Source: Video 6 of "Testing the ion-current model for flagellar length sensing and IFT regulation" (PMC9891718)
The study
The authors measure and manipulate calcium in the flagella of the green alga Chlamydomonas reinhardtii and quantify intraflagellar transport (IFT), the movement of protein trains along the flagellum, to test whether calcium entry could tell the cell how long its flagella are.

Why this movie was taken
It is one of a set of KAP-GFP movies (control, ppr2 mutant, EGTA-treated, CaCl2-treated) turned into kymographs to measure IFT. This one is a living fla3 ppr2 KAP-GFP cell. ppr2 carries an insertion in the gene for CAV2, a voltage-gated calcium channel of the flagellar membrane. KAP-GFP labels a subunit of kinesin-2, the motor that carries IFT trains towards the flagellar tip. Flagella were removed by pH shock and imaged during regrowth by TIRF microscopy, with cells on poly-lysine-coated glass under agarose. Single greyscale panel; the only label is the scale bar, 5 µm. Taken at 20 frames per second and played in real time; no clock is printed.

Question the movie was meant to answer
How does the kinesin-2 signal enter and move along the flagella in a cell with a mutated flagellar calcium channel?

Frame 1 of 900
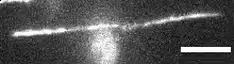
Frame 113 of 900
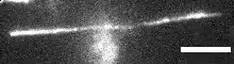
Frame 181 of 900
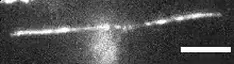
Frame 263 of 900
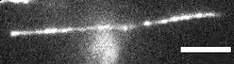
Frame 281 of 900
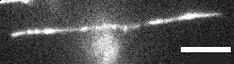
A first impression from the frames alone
Trains start slowly and speed up, by more than a sloping shaft easily explains. Seen: trains repeatedly move at about 0.7-1.1 µm/s near the base and 1.5-2 µm/s farther out, in both flagella. Inference: if true speed were constant, an apparent drop from about 1.7 to 1.0 µm/s needs a slope of roughly 54 degrees, lifting the shaft about 1.4 µm for each micrometre of path seen. A shallow TIRF field should then lose the trains, yet they remain visible. The slope account therefore has difficulty unless illumination reaches deep, which the visible cell-body glow leaves possible. Alternatives are gradual motor engagement, drag at the transition zone or cell-wall collar, or a change in the number of active motors. C. elegans kinesin-II also speeds up across the transition zone. I also saw it in the control cell, so it is not specific to ppr2.

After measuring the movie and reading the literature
Transport trains start slowly near the flagellum base
In both flagella of one algal cell, motor-driven cargo trains taken together move at about two thirds of their later speed in the first micrometre, and the sharp focus of the shaft there argues against tilt as the whole cause, but tracking of single trains was mixed.

The test that would settle this, tracking trains in three dimensions with a marker for the transition zone, cannot be run here. Single-train tracking, the next best, came out mixed: 1 of 4 tests below p=0.05. The claim is therefore about the average traffic in 2 of 2 flagella of one ppr2 cell.

What is seen: both flagella emerge from two fixed spots 0.7 µm apart, probably basal motor pools (inference), giving a clear origin. The time signals take to pass between neighbouring points gives local speed. In the right flagellum it climbs from about 1.0 µm/s at 0.8 µm to 1.6 at 3.2 µm; in the left from 1.3 to about 1.8-1.9. The proximal to distal ratios, 0.67 and 0.69, have bootstrap ranges well below 1. Simulated constant-speed trains with a flickering base pool give a flat line.

Geometry is the main challenge, because a descending flagellum makes trains look slow. Tilt alone would place the shaft about 1.6 µm above its distal part at 0.8 µm from the base. A simple, uncalibrated optical model predicts strong widening, yet the moving signal stays about 0.4 µm wide at 0.5-1.5 µm. Bases that lift in other cells do widen. The first reader's argument that TIRF would lose the trains is less secure. The base spots themselves are somewhat broader, 0.55 µm, and signal weakens there, so a little tilt close in is likely.

What speaks against: chained tracking found only 8 of 16 right-flagellum trains faster distally, though this method scored 19 of 61 on constant-speed simulations and so leans against acceleration. Speed also dips near 6 µm, and in the middle third of the movie the right flagellum slows again at 3.5-4 µm. In the other KAP-GFP movies the rise between 2.0 and 3.6 µm separates statistically in 2 of 6 flagella, and tilt could cause it; control single trains showed no acceleration, 12 of 26. The first reader's statement that the control shows it is weakly supported at best.

The cause is untested. Gradual motor engagement fits; drag in the transition zone alone seems too short-ranged (inference).

The paper plots speed against flagellar length, not position. A slow start with acceleration is known in C. elegans, while a Chlamydomonas study reports none and another assumes constant speed. What remains new is a possible slow start in one Chlamydomonas cell, worth checking in flagella that lie flat from the base.

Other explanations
Shares of one total with the main explanation (55%):

Mixed population or train identity, 15%: slow trains dominate the proximal correlation and fade before the distal zone. For: single-train tests below p=0.05 in 1 of 4. Against: no clear link of brightness with proximal speed (r about -0.2).

Correlation or base-pool artefact, 13%. Against: synthetics with a fluctuating pool show no slowing and the effect extends past the blur. For: right-flagellum hops 8/16.

Tilt alone, 12%. For: moving amplitude on the right falls from 34 at 1.5 µm to 20 at 0.5 and 11 at 0; base spots 0.55 µm wide; deep illumination is likely from the body glow, so the first reader's TIRF-loss argument is not decisive. Against: focus widths.

Other, including general speed variation along the shaft (dips near 6 µm), 5%.

Not exclusive: some tilt in the last 0.4 µm, about 50%. Mechanisms within the main explanation are untested: transition-zone drag alone looks too short in range (inference, established transition-zone size of a few hundred nanometres); gradual motor engagement fits but has no direct evidence. A ppr2-specific effect is not excluded for the first micrometre.

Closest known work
Nearest: PMC11043347 (opened), C. elegans: kinesin-II velocity rises gradually from about 100 to 350 nm/s across the transition zone and further beyond about 1 µm, attributed to crowding, motor engagement and handover to OSM-3. Same: slow start, gradual rise. Differs: two kinesins, lower speeds, single-molecule data.

PMC5662288 (opened), Chlamydomonas including KAP-GFP: 'did not observe acceleration and deceleration of IFT motors near turnaround zones'. Same organism and label, opposite statement; this counts against my reading.

PMC7017341 (opened), Chlamydomonas: analysis rests on highly processive motion at constant speed giving straight lines; also against.

PMC5451262 (opened), Chlamydomonas basal pools and departing trains: no positional speed in the passages returned.
PMC11148470 (opened), Leishmania: no proximal profile in the passages returned.
PMC11970479: search listing only, not opened.

Left as new: a position-resolved slow start in Chlamydomonas, in 2 flagella of 1 cell. Paywalled and unsearched work may already contain it.

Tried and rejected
Body glow as base: rejected. Base settling into focus: spots brighten (right 68 to 126, left 108 to 134) at constant FWHM of about 0.55 and the slowing does not lessen. Constant-speed synthetics for the correlation method: no false slowing. Retrograde trains in Video 9 as tilt control: correlations below 0.1, unusable; absolute speeds near 1 µm/s there rest on an assumed frame interval. Single-train tracking: four tests, one below 0.05. Control single trains: 12/26 faster distally, no support. My earlier statement that the slowing repeats in all three KAP-GFP movies was too strong: 90% ranges separate in 2 of 6 flagella.

